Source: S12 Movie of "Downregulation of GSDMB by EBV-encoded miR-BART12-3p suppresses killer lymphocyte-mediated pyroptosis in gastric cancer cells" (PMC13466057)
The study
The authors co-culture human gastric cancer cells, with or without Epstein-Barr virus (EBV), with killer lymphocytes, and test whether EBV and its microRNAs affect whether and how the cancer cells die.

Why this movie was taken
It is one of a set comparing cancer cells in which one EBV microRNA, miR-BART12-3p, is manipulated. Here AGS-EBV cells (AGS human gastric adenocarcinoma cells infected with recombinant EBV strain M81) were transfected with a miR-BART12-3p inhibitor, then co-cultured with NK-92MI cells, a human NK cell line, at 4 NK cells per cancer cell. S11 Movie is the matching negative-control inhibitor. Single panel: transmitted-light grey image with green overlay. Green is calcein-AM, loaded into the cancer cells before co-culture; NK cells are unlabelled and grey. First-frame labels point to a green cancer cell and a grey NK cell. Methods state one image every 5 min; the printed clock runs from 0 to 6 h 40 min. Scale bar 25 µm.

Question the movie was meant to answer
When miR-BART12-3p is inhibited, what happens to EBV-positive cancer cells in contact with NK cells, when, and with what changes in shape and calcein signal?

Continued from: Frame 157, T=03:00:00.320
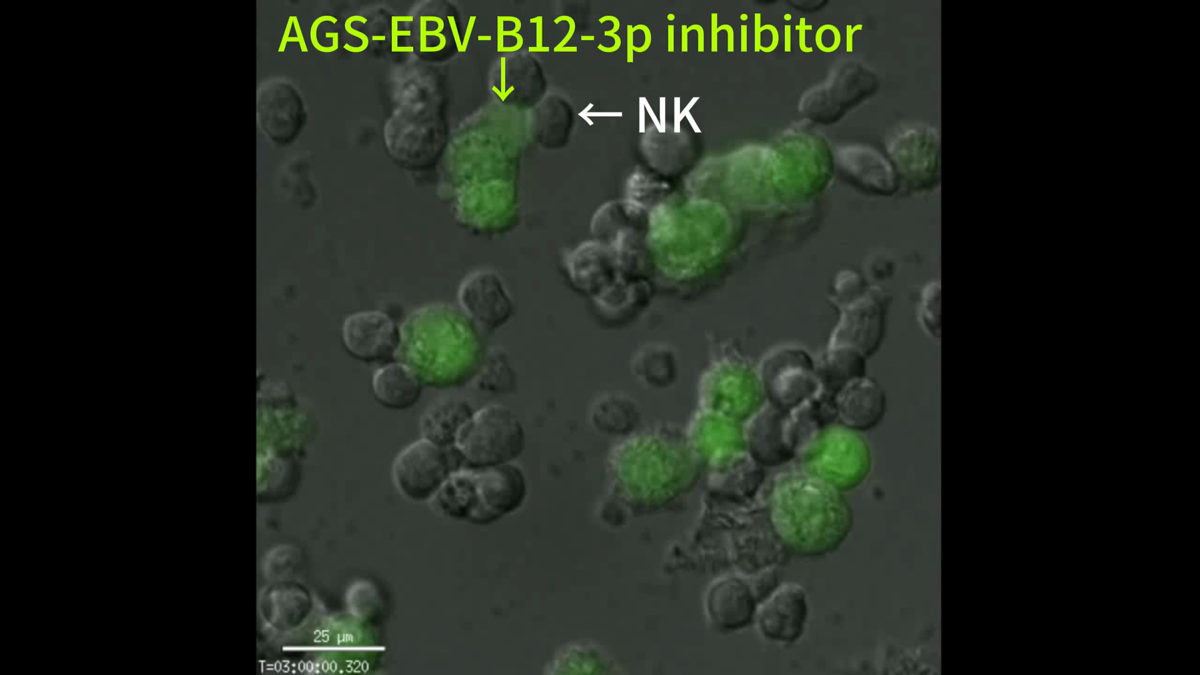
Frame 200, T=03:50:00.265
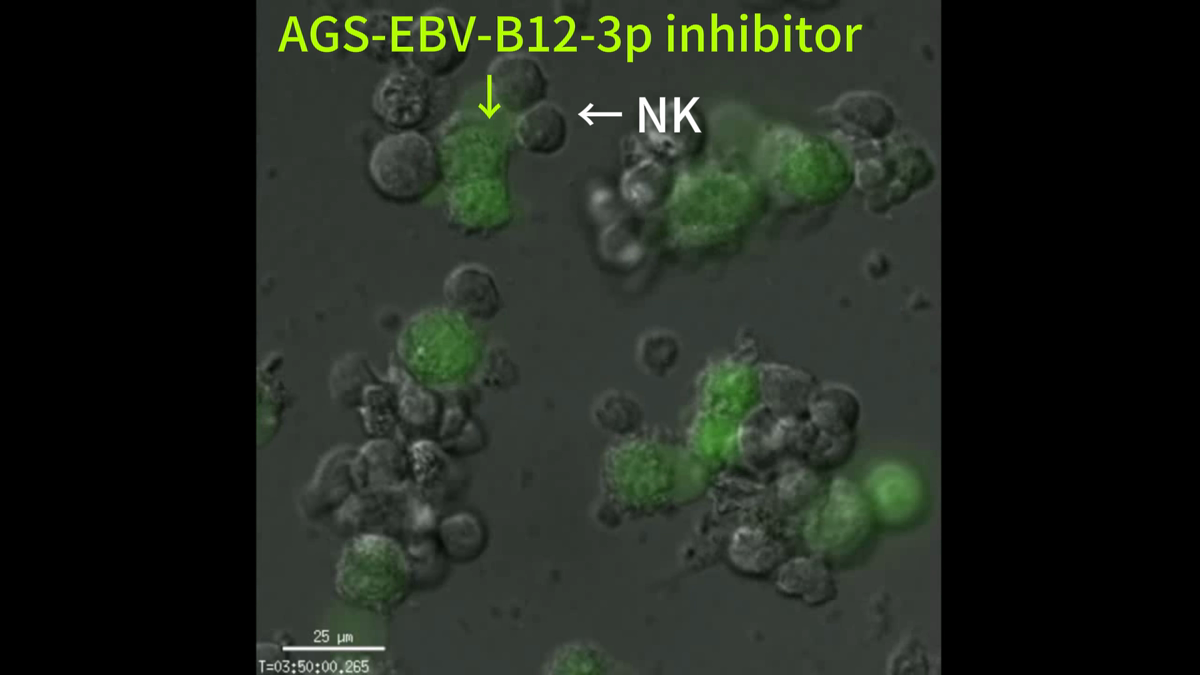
The NK-92MI attack now coincides with the clearest target injury so far: the middle cell of the large cluster balloons. Its haze swells beyond the cell body by 205 minutes and is a smooth, pale dome at 230, still holding faint calcein. Persistence makes a one-frame focal shift unlikely. Membrane has probably lifted off the cortex and filled with dilute cytoplasm without yet rupturing, as in pyroptosis or perforin injury; calcein cannot tell these apart.

The same form appears elsewhere. The granular cell left of the central-right pair has a distinct smooth lobe from about 185 minutes. A pale lobe shows below the target under the NK clump from about 220, as NK cells from the two groups join into one column. The left-edge target also shows a smooth, dim lobe from about 205, while it drifts out of the field.

At the far right, a dim target takes another course: an NK cell stretches along it at about 180 minutes, and from 190 it pushes out several small rounded bodies, more like apoptotic blebbing. The central-right pair stays bright despite dense NK contact, so injury is asynchronous. The lower-right pair's late pallor comes with blur, so focus may explain it.

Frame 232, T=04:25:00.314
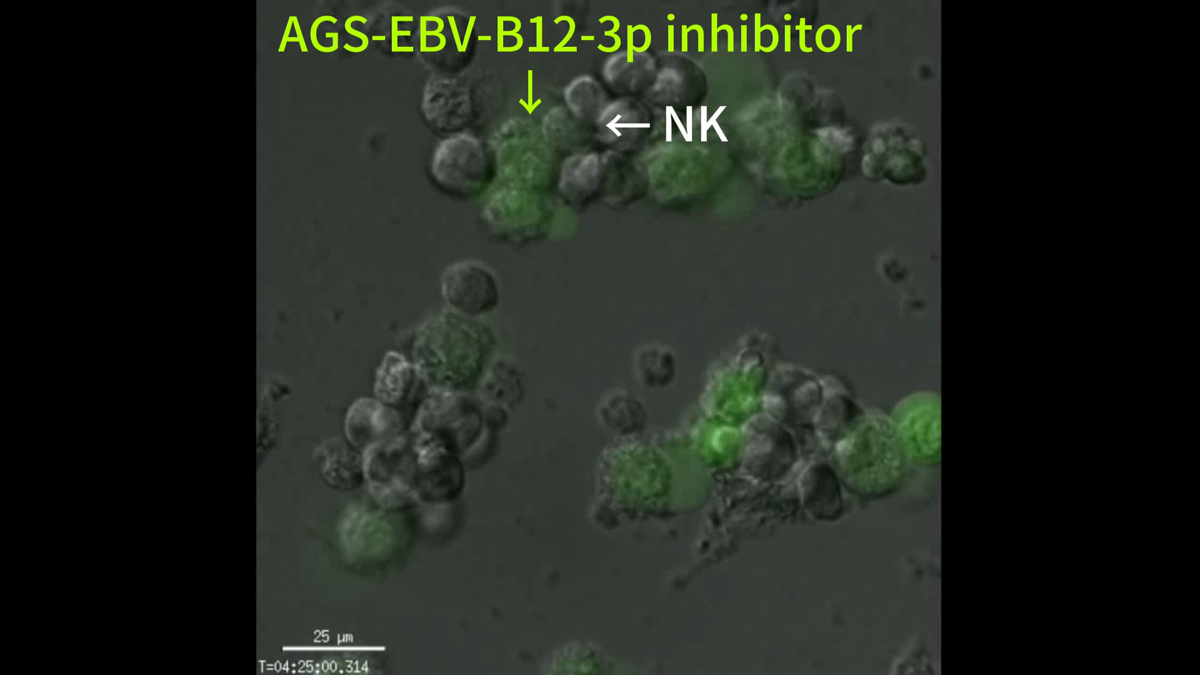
The NK attack is now injuring several targets at once, mostly by ballooning and gradual dye loss. In the granular cell left of the central-right pair, the smooth lobe swells into a balloon rivalling the cell body. The target below the NK clump carries a separate pale balloon, a clear disc by 235 minutes. A second pale dome appears beneath the large cluster by 250, and a small lobe becomes distinct on the labelled pair's lower cell. Cytoplasm probably flows into membrane detached from the cortex as the cell takes up water.

The single round target fails differently. It loses about two-thirds of its signal between 220 and 260 minutes, with a faint lobe beside it, and becomes dim and coarse without shrinking. The central-right pair loses only about a tenth, so bleaching cannot explain this; a leaking membrane can. The left-edge target's body has left the field, so its end is unknown. The far-right cell separates as a compact knot of small bodies around a dim core, more apoptosis-like.

NK cells now bridge the labelled pair and large cluster. The lower-right pair refocuses with dye retained, supporting focus as the cause of its pallor.

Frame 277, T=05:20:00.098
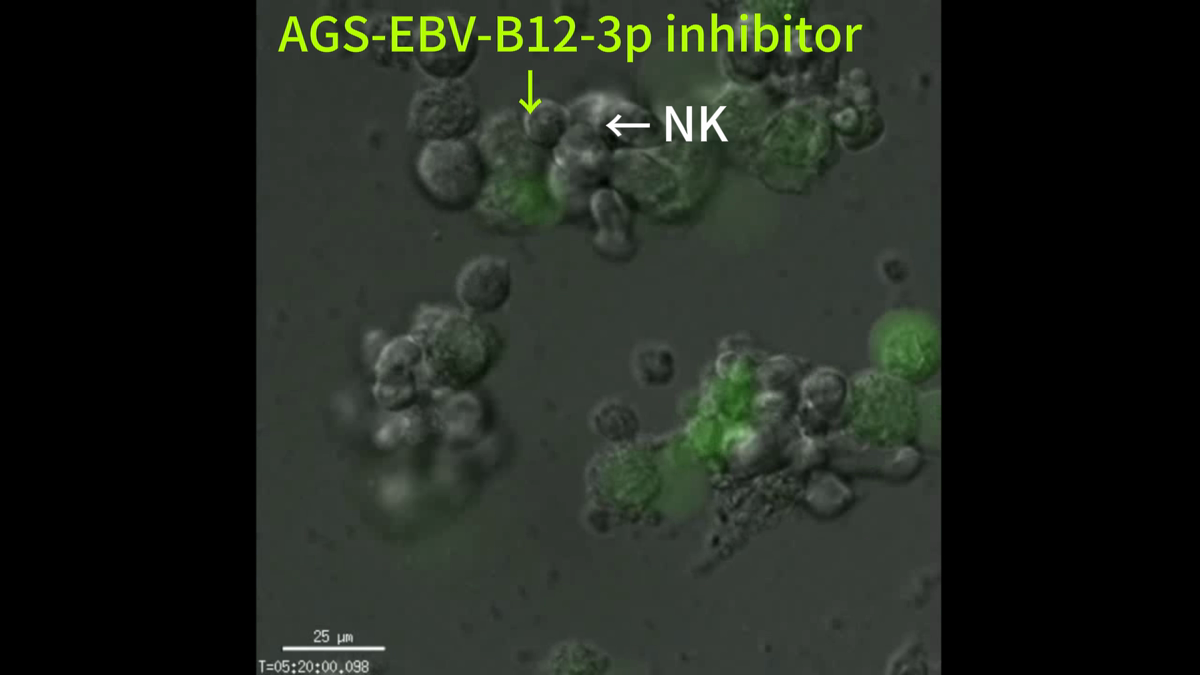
The attacked cancer cells now begin to fail outright, and the labelled pair's upper cell is the first seen to empty abruptly. Its body still holds calcein at 290 minutes and is a grey, granular remnant at 295, and the pale haze above it disappears in the same step. Loss within five minutes, about three hours after its NK-facing lobe appeared, fits final membrane rupture after long swelling. Its partner survives, with dye concentrated in a smooth lobe toward the NK cells.

The single round target is nearly empty, but it faded gradually. Two of the large cluster's cells fade without shrinking, toward the brightness of their own pale domes. This suggests that body and balloon are mixing into one diluted volume, with slow leakage or bleaching added, rather than sudden rupture.

Ballooning spreads in the lower-right pair: the granular cell gains a pale lobe by about 305 minutes, and its bright partner sits inside a smooth halo of dye. The target below the NK clump keeps its balloon, which swings to another side by 300, before the group defocuses. The central-right pair stays bright, despite NK cells still crawling and stretching nearby.

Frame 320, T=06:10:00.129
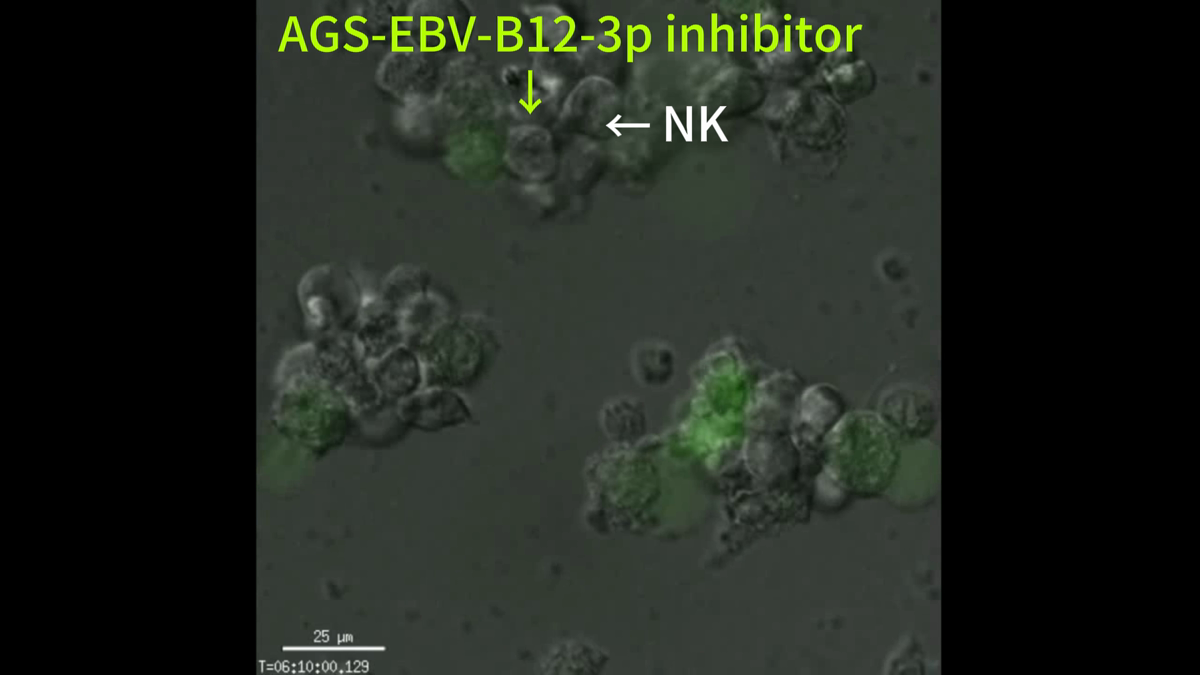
Ballooned cancer cells are now rupturing suddenly. The clearest case is the bright cell of the lower-right pair. It fills a smooth halo with calcein at 320 minutes, and by 325 it is a grey, granular body, with a thin, empty round outline still around it. Loss of body and halo dye within five minutes fits rupture of a membrane already stretched off the cell, which leaves the shell and the nuclear remnant behind.

The third cell of the large cluster, beside the compact knot of small bodies, follows. It carries a pale, dye-filled skirt from 320 minutes, keeps its dye to 350, and has lost it by 355. A grey body with a thin, crumpled fringe remains. Other targets' steady signals across both steps rule out a focal or exposure change.

The remaining granular cell of the lower-right pair keeps dye in both its body and a balloon through 370. The target below the NK clump swings round, refocuses by 350 and still holds calcein, with a pale balloon. The labelled pair's lower cell also retains dye, and the central-right pair stays bright, so ballooning does not fix the time of rupture. These features favour lytic death without identifying its pore.

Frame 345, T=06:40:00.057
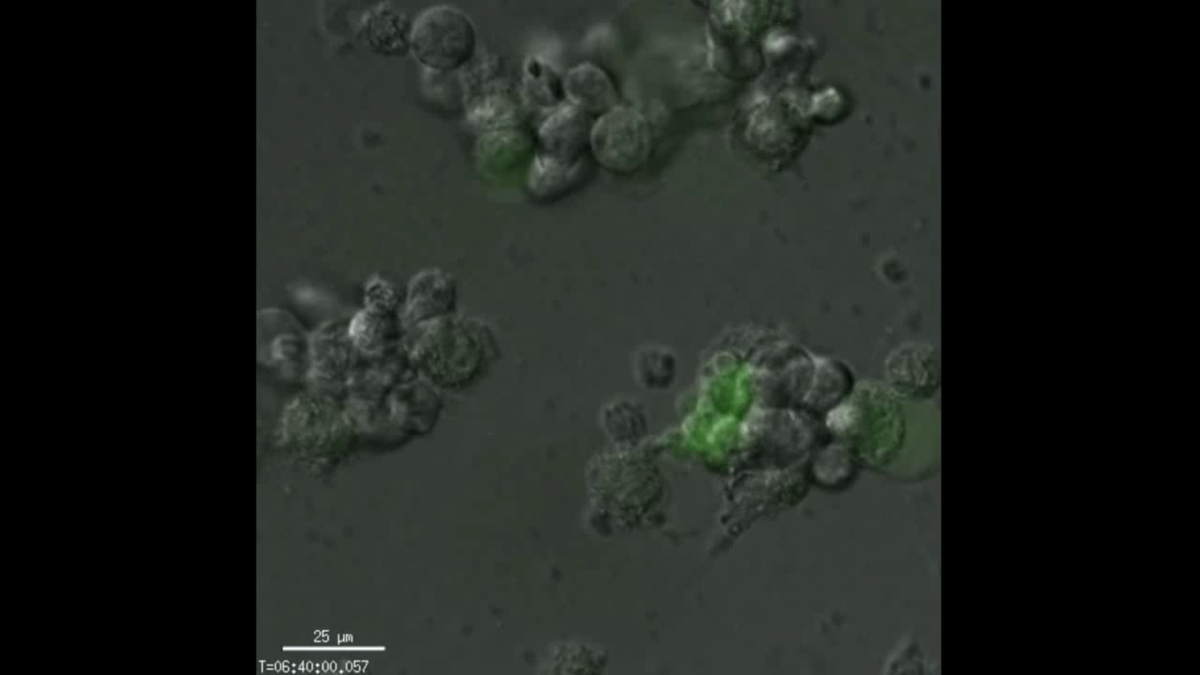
Two more ballooned targets now rupture. The granular cell beside the central-right pair keeps its lobe through 380 minutes, then loses it by 385 while its body fades to a grey, granular remnant. The target below the NK clump loses its balloon between 385 and 390 minutes, and its body is mostly empty by 395 to 400. Losing balloon and body dye almost together suggests one shared cytoplasm emptying through a failed membrane. Both balloons had lasted about two and a half to three hours, so swelling long preceded rupture.

Other ballooned cells have not reached that step. The remaining lower-right cell keeps its dye-filled balloon at 400 minutes, the large cluster's domes still hold a faint signal, and the labelled pair's lower cell is dimmer but not empty. The central-right pair stays bright despite hours of NK contact.

With miR-BART12-3p inhibited, then, most followed targets balloon or leak from about two to three hours and empty asynchronously, often leaving large bodies. This favours pyroptosis-like lysis, though perforin damage or secondary necrosis remains possible. Only comparison with control-inhibitor cells and molecular assays can attribute it to the microRNA.

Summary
NK-92MI cells bind calcein-loaded AGS-EBV cells, cluster around them and injure them over hours. NK killing generally proceeds through perforin and granzymes delivered at a synapse, but this movie shows only the contacts. For about 95 minutes, NK cells tighten and rearrange their conjugates while the followed targets round, bleb and keep their dye. From about 110 to 135 minutes, a persistent pale lobe forms on the labelled pair and the left-edge target becomes ragged and patchy, before it drifts out of the field. Between about 170 and 265 minutes, several targets extend smooth, faintly filled balloons, a sign that membrane has lifted off the cortex and filled with dilute cytoplasm. The single round target instead fades over about 40 minutes, from 220 to 260. Abrupt losses of calcein then follow one cell at a time, at 290–295, 320–325, 350–355, 380–385 and 385–395 minutes, each within about 5 to 10 minutes and each in a cell that already carried a lobe, halo or balloon. This fits final membrane rupture. At 400 minutes the central-right pair is still bright, the remaining lower-right cell keeps a dye-filled balloon, and the large cluster's domes are still faintly filled.

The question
With miR-BART12-3p inhibited, most followed cancer cells balloon or leak from about two to three hours, then lose calcein asynchronously, leaving large granular bodies rather than shrunken ones. Frames at 0, 35 and 95 minutes show filled targets, 265 shows balloons, 325 shows an emptied body inside a thin shell, and 400 shows remnants beside survivors. Bleaching contributes: the surviving pair loses about half its signal over the movie, but steadily, unlike the stepwise losses. The movie answers the descriptive question clearly for many cells, less so for those that defocus or leave the field. It answers the mechanism only partly. The shapes favour pyroptosis-like lysis, and granzyme A is known to release the pore-forming part of GSDMB in cancer cells [PMC10154425], but calcein cannot exclude perforin damage or secondary necrosis, and one dim cell at the far right broke into small bodies, more like apoptosis. In the control-inhibitor movie (S11), several bright targets keep strong dye for ten hours beside NK cells, though at least one dim target swells into a clear-rimmed shell. That points toward an effect of the inhibitor, but it is one field each, with different dye loading and imaging.

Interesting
1. One granular cell balloons from about 185 minutes and ruptures only by 385; another holds its balloon for about two and a half hours. Swelling may be a prolonged state before rupture, with membrane repair or delayed NINJ1 action. In pyroptotic macrophages, silencing NINJ1 sustains the ballooned form [PMC9754625]. The delay is well supported; its cause is a guess. Propidium iodide, an LDH time course and NINJ1 or repair-factor knockdown could test it.

2. That same granular cell has no visible NK cell touching it before its lobe appears, and the lobe grows on the side facing the central-right pair. Soluble mediators, bystander injury, transfection stress or a contact above or below the focal plane could explain it. My confidence is low to moderate. Useful tests are inhibitor-treated cells without NK cells, NK cells across a transwell, and faster volumetric imaging.

3. The central-right pair stays bright through hours of NK contact, beside cells that rupture. It may have taken up less inhibitor, expressed less gasdermin or fewer activating ligands, repaired its membrane better, or met exhausted NK cells. Survival is clear to 400 minutes; the reason is unknown. A labelled inhibitor, a granule-release reporter and single-cell staining of survivors could separate these.

